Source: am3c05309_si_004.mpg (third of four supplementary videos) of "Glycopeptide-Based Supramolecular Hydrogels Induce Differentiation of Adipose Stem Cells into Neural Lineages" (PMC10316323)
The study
The authors make hydrogels from a short aromatic peptide (Fmoc-FF) or the same peptide carrying a sulfated sugar (Fmoc-FF-GlcN6S), by temperature switch (T method) or solvent switch, DMSO to water (S method). They culture cells on them without added differentiation factors and study how the sugar and gel stiffness affect the cells.

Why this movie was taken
It is the sugar-free comparison, live cells on an Fmoc-FF gel made by the S method; companion videos show the T and S glycopeptide gels and tissue culture plastic. The cells are most likely primary human adipose derived stem cells; the caption says only "live cells". Single grey panel, probably unstained contrast imaging on an inverted microscope; no fluorescent markers. The caption gives a period of 11 days; the last frame is labelled "11 days" and has a scale bar (apparently 200 µm, hard to read). The interval between images is not given, and the first frame shown has no time label.

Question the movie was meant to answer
Do cells placed on the sugar-free peptide gel adhere or spread over 11 days, and how are they distributed?

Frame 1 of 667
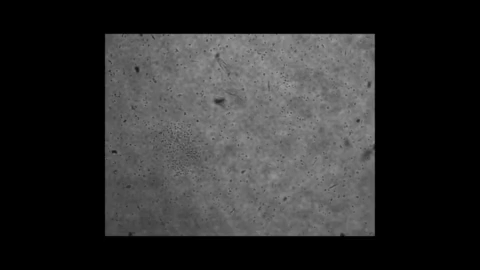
The system is living cells, most likely human adipose-derived stem cells, on a gel of Fmoc-FF. This peptide is known to self-assemble, through aromatic stacking and hydrogen bonding, into nanofibres that entangle and hold water; adding water to the DMSO solution triggers that here. The fibres carry no integrin-binding sequence and, without the sulfated sugar, no mimic of the glycosaminoglycans that bind growth factors and matrix proteins. On permissive surfaces, these cells attach through integrins, usually to adsorbed fibronectin or vitronectin, then build focal adhesions, pull with actomyosin and flatten into spindles. The movie tests whether the bare peptide gel supports that over 11 days.

At this untimed start, the likely cells are small, compact, round bodies, mostly separate, with no clear lamella or spindle outline, as expected of cells that have not spread. Roundness alone cannot separate loose cells from weakly attached ones, and some dots may be gel particles. They are scattered widely but unevenly, with one dense patch that probably reflects uneven settling or a local dip in the gel. The few fine streaks are more likely peptide fibre bundles than elongated cells, and the larger dark, blurred bodies may be clumps or gel fragments outside the focal plane.

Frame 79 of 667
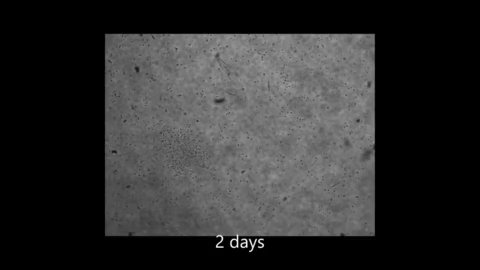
By the movie's 2-day mark, the likely cells have not visibly spread on the bare peptide gel: the scattered bodies remain small and round, without broad lamellae or spindle shapes. On tissue culture plastic, adipose stem cells usually flatten within about a day, so adhesion here is probably too weak to support traction. Most scattered bodies also hold their positions. Fibre entrapment or weak attachment could explain this, as could some being embedded gel particles.

The dense patch behaves differently: its members keep rearranging and its outline shifts modestly, extending on the side facing the field's centre. This suggests a loose population jostling in a fluid pocket or dip rather than a colony gripping the gel. Meanwhile a blurred body, possibly a piece shed from the large dark clump near the centre, drifts to the patch's edge and is no longer distinct. Its defocus and smooth passage favour floating material carried by medium over a crawling cell.

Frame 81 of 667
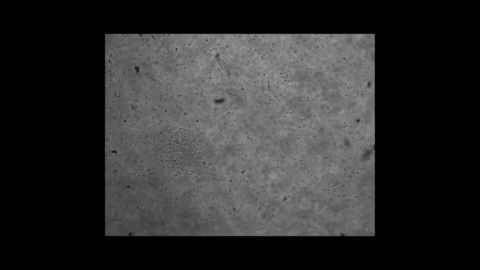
Over these two frames the likely cells outside the dense patch do not visibly change: they stay small and round and keep their positions and spacing, with no lamella or spindle appearing. That is too short an interval to say more about spreading. The steady fibre-like streaks and dark clumps show that the gel itself is not shifting.

The dense patch is still the exception. Its members rearrange so much from one frame to the next that individuals cannot be followed, and its edge toward the field's centre looks slightly thinner, so the earlier extension there was probably a fluctuation rather than the start of outward migration. A free sphere about 15 µm across would diffuse roughly ten micrometres in a quarter of an hour, so if the frames are minutes apart, Brownian jostling could reshuffle close neighbours. Shifting a whole edge would more likely need weak convection in a pocket of liquid, with unattached cells or particles carried along. Active crawling cannot be excluded, because the frame interval is not given.

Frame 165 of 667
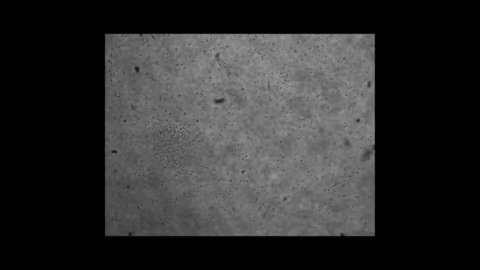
The dense patch drifts as a loose group over the bare peptide gel, while the likely cells around it stay round and fixed. Its edge toward the field's centre draws back early, and its upper end then extends, giving a net shift of roughly 150–250 µm away from the centre, if the bar is 200 µm, with small back-and-forth wobbles. The ground it leaves is almost empty, so few members were firmly attached there. This further weakens the idea of outward migration.

A second, much smaller mobile group shows itself on the far side of the elongated dark clump, beside a short fibre-like streak: a few dots there come and go between fixed neighbours. Loose material is therefore not confined to the dense patch.

Weak flow or slow settling in liquid-filled pockets probably carries both groups, since the neighbouring bodies, fibre-like streaks and dark clumps do not move with them. On other non-adhesive gels, mesenchymal stem cells often pull together through cadherins into compact spheroids, but the patch members remain separate dots without a smooth, tightening outline. Unattached cells or mobile gel particles both fit. Elsewhere, no lamellae or spindle shapes appear, so there is still no sign that integrin-based traction has developed.

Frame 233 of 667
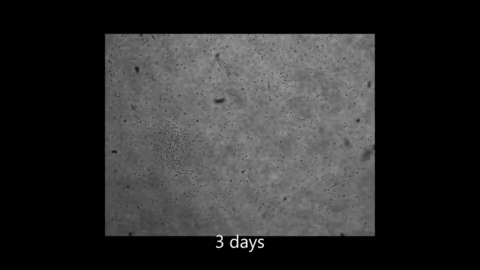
By the 3-day mark the scattered bodies on the bare peptide gel have still not spread, and their arrangement is almost unchanged, with no obvious gain in number. Adipose stem cells need integrin adhesion and spreading to enter the cell cycle efficiently, so the lack of visible growth would fit poor attachment. Even weakly attached live cells usually wobble or bleb, so such stillness makes gel entrapment, dead cells or gel particles more likely for many of them.

The dense patch deforms rather than drifting as a whole. Its upper part first shifts away from the field's centre, then partly returns and becomes more diffuse, while its lower tip stays in place. This reversal fits loose members circulating in a liquid pocket, with the lower tip perhaps caught on gel or at the pocket's edge. The patch neither tightens into a spheroid nor sends spread cells outward.

The small second mobile group also changes place: some of its dots now appear a few hundred micrometres nearer the elongated dark clump, between bodies that stay still. It too looks carried rather than attached.

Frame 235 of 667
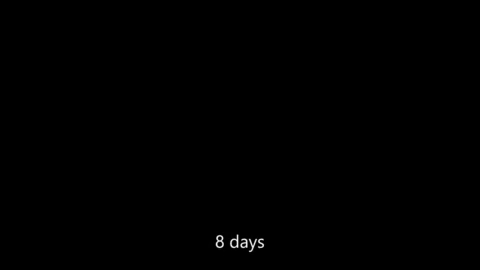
The cells and gel cannot be seen here: the frame is blank apart from an 8-day label, so the movie skips about five days after the 3-day mark. The blackout is an editing break or missing image and says nothing about cell loss or gel collapse.

The unseen gap is biologically long. Over several days, surviving adipose stem cells can secrete fibronectin and collagen, and serum proteins can adsorb to peptide fibres, so cells that were round at day 3 might gain integrin footholds and spread late. Cells left unattached could instead die by anoikis, the apoptosis that follows loss of adhesion, or cluster through cadherins. Fmoc-FF gels can also soften or erode in medium, which could release trapped bodies. None of these is shown. If images return at day 8, differences in the dense patch or in cell number could also reflect a medium change or a different field, so positions should not be assumed continuous with day 3.

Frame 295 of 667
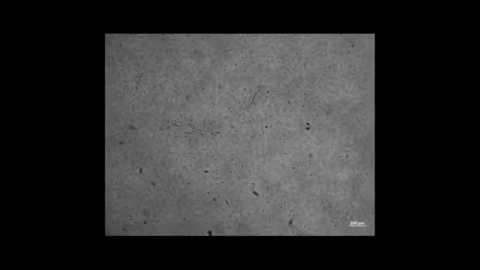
In the segment following the 8-day label, the likely cells on the bare peptide gel are still mostly small, separate, round bodies, with no clear lamellae, spindles or connected cell layer. If the bar is 200 µm, many dots are about 15–20 µm across, which fits rounded adipose stem cells but does not rule out particles. A week of possible serum-protein adsorption and matrix secretion has therefore not produced obvious late spreading here.

The clump with trailing fibres and a dark clump near it return in the same arrangement as at day 3, so this is the same gel with the field moved by about 1.9 mm. Within the narrow shared strip, several single round bodies also lie where they lay five days earlier relative to the clump, while others are no longer distinct. Bodies that hold one place this long are probably trapped in or stuck to the gel, whether alive or dead, or are gel particles. Lower contrast now could hide some of the others, so loss cannot be separated from focus.

The earlier dense patch would lie outside this field, so its absence says nothing about dispersal. The wavy, partly paired streaks run roughly 300–400 µm, longer than most single spread stem cells, so fibre bundles or gel creases are more likely. Survival cannot be judged.

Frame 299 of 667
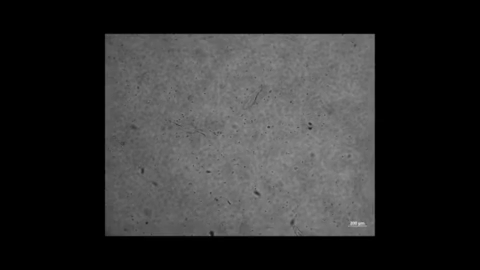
The likely cells do not move on their own over this short interval. Nearly all the round bodies, fibre-like streaks and dark clumps shift sideways together by about 20 µm, roughly one cell width if the bar is 200 µm, and their spacing is preserved. Crawling cells would take separate paths, so the cause is stage drift or the gel sliding as one slab in its dish. The bodies keep their places relative to the streaks, which fits their being held in or resting on the same gel, though stage drift alone would look the same.

The one local change is beside the elongated dark clump below the centre: a short chain of dots next to it shortens and fades while the clump stays intact. Loose particles or unattached cells shifting against it, or leaving focus, are likelier than a cell retracting a process. The streaks also look fainter, so focus probably changed slightly. No body gains a lamella or spindle shape.

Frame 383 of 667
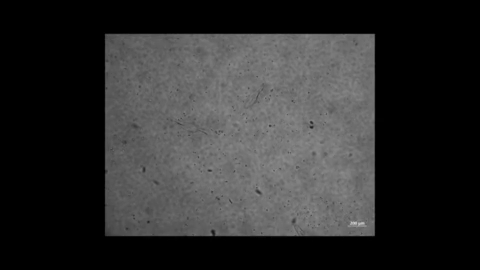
The likely cells on the bare peptide gel still fall into two populations, one fixed and one mobile. Most round bodies keep their places relative to the streaks and dark clumps. After a small early shift of everything together, again stage or gel movement, they hold still and none gains a lamella or spindle shape.

Near the lower clump with trailing fibres, a loose group of dots becomes conspicuous midway, spreads toward that clump, then looks sparser and fainter by the end. A mobile population is thus present here too, about a millimetre from the site of the earlier dense patch, though it may not be the same group. Its members arrive together and rearrange too much to track, so weak flow carrying unattached cells or particles, or movement through the focal plane, is likelier than division or coordinated migration. A second blurred body appears late beside an existing one, probably floating material. Without traceable paths or spread shapes, viability remains undecided.

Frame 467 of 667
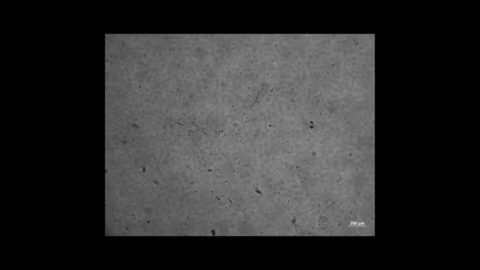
The likely cells still divide into a fixed and a mobile population as the movie passes its 9-day label. The scattered round bodies keep their places beside the fibre-like streaks, and none spreads or visibly divides, so late integrin anchorage remains unsupported.

The mobile group first thins and shifts away from the clump with trailing fibres, then gathers into a denser patch farther from it. Its members remain separate dots without a smooth outline, so this looks more like flow or settling collecting loose material than cadherin-driven compaction into a spheroid. The second blurred body is soon gone, as expected of floating debris.

The day labels imply roughly 11–13 minutes per frame since day 8, and about 9 minutes between days 2 and 3, if images are evenly spaced. Mesenchymal stem cells on fibronectin crawl about 0.4 µm per minute [PMC4198140], or some 5 µm per frame, so the dense patch's reshuffling before day 3 fits passive transport better than migration. Whether the mobile bodies are cells or particles remains unresolved.

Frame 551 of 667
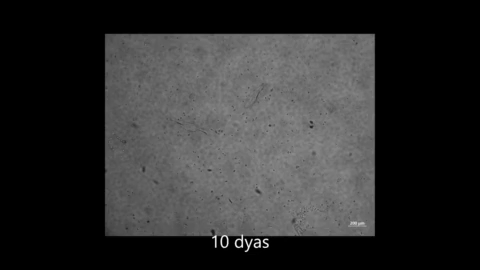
The mobile population breaks up and regroups as the movie reaches its 10-day label, while the fixed, likely cells on the bare peptide gel still do not spread or visibly divide. The dense patch first thins until few members remain visible. A loose group then appears above the clump with trailing fibres, crowds around it, and finally opens into an arc reaching roughly 300–400 µm away, with some dots among the fibres.

This reversal corrects my earlier suggestion of settling: settling alone should leave material in place, so changing flow or passage through focus fits better. The clump may briefly trap unattached cells or particles, but the members' quick release argues against cadherin-driven compaction or stable adhesion to it. Self-propelled contaminants are another possibility, since individuals cannot be tracked. A fainter string of dots also appears at the opposite edge of the field, so loose material is not confined to one pocket.

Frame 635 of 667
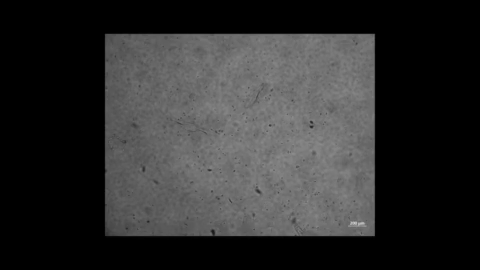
The mobile population gathers around the clump with trailing fibres once more, then scatters and partly re-forms, while the fixed, likely cells on the bare peptide gel still neither spread nor visibly divide. The arc first draws in to a crowd above and beside the clump and reaches its other flank. In the second half it opens into a broad scatter on both sides, thins, and briefly reappears to one side of the clump before only sparse dots remain. Neighbouring fixed bodies stay similarly sharp, so the loose members have probably dispersed or left the focal plane themselves rather than vanished through refocusing.

Almost none stay on the clump, which again argues against stable integrin or cadherin attachment. Repeated gathering is harder to explain by simple one-way drift, which should eventually carry loose material off; recirculating flow in a liquid pocket, or self-propelled contaminants, would fit better. Larger dark bodies also pass near the clump late on, and a compact one lies roughly 400 µm from it at the end. Their sudden arrivals suggest loose debris or small aggregates, not local cell growth.

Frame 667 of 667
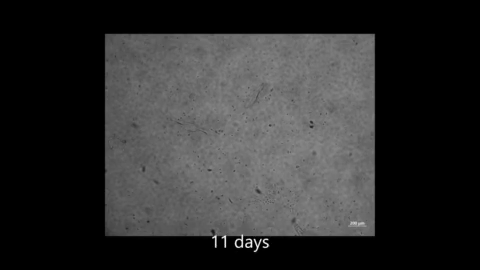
The mobile population regroups in a new place as the movie reaches its 11-day label, while the fixed, likely cells on the bare peptide gel still neither spread nor visibly divide. Loose dots reappear near the clump with trailing fibres, gather above it, then shift roughly 200 µm to crowd beside and beneath the elongated dark clump, where they remain as separate dots. At about 12 minutes per frame the patch moves roughly 1 µm per minute, above the 0.4–0.7 µm per minute reported for mesenchymal stem cells crawling on fibronectin [PMC4198140]. Those cells were attached, whereas these show no lamellae and shift as a loose crowd. Recirculating medium carrying unattached cells or particles, or self-propelled contaminants, therefore remains likelier than stem-cell migration. The compact body that had just arrived is gone within a few frames, so it was probably floating debris.

In the periods shown, the scattered bodies stay round, mostly single and unevenly distributed, without a spread layer or compact spheroid. This fits weak integrin anchorage on the sugar-free peptide, but cannot distinguish live unspread cells from dead cells or gel particles.

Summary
Fmoc-FF forms a nanofibre gel without built-in integrin ligands or sulfated sugar, so anchor-dependent cells would need adsorbed or self-made matrix to grip and flatten. From the start through the 2- and 3-day labels, the likely stem cells stay small, round, mostly single and fixed beside fibre-like streaks. A dense patch reshuffles and shifts, without tightening into a spheroid, and a much smaller mobile group stirs elsewhere. A blank frame then skips about five days. The images return on the same gel, with the field moved by about 1.9 mm; in the shared strip the dark clumps and several single bodies have kept their places. From day 8 to day 11 the fixed bodies still do not spread or visibly divide. A loose population gathers and scatters near the clump with trailing fibres, forming a patch around day 9, an arc around day 10 and a crowd beside the elongated clump at day 11. Evenly spaced images would be about 12 minutes apart in this later part. Weak integrin anchorage fits the fixed bodies; recirculating flow or self-propelled contaminants could explain the mobile ones.

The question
Partly. The likely cells show no clear spreading: no lamella, spindle or connected layer appears at the start (frame 1), by the early segment (frame 165), or from day 8 to day 11 (frames 295, 467 and 667). The companion movie on tissue culture plastic, with the same printed scale bar, shows spindle cells from its start and a dense layer after day 8, so spreading would have been visible at this resolution, though thin single processes could be missed. Adhesion is unresolved, because bodies that hold position could be weakly attached, trapped in the gel, dead or gel particles. They are scattered singly and unevenly, with shifting local crowds but no compact spheroid. The T-method glycopeptide gel carries spread, elongated cells, and the S-method one carries clusters that extend processes among spindle cells. Losing the sugar therefore goes with losing spreading, but one movie each cannot separate the sugar from stiffness or seeding. Days 3 to 8 are missing.

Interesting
1. A mobile population repeatedly gathers and scatters while nearby bodies stay fixed (frames 1, 165, 467 and 667). Loose-looking patches of separate round cells also shift among spread cells on the T-method glycopeptide gel, which favours unattached cells, though particles in recirculating medium or motile contaminants remain possible. I am confident that it moves separately, but not of its identity. Second-scale imaging with tracer beads, nuclear and viability dyes, and microbial culture could separate these.

2. Round bodies persist for days without obvious blebbing, spreading or division (frames 1 to 233 and 295 to 667), and several stay in place across the gap. On plastic, the cell pattern rearranges substantially within a day. The fixed bodies could be quiescent cells, trapped dead cells or particles; the persistence is clear, but viability is unknown. Live/dead and nuclear staining, EdU labelling and a cell-free gel would test this; moving survivors to an adhesive surface would test recovery.

3. Fewer bodies are visible after the gap, even in the strip of gel shared by both segments (frames 233 and 305). This could reflect death, detachment or washing away, but contrast is also lower afterwards and the size of the drop depends on how faint a dot is counted, so confidence is low. Imaging one marked field throughout in fixed focus and counting cells recovered from the medium would test it.

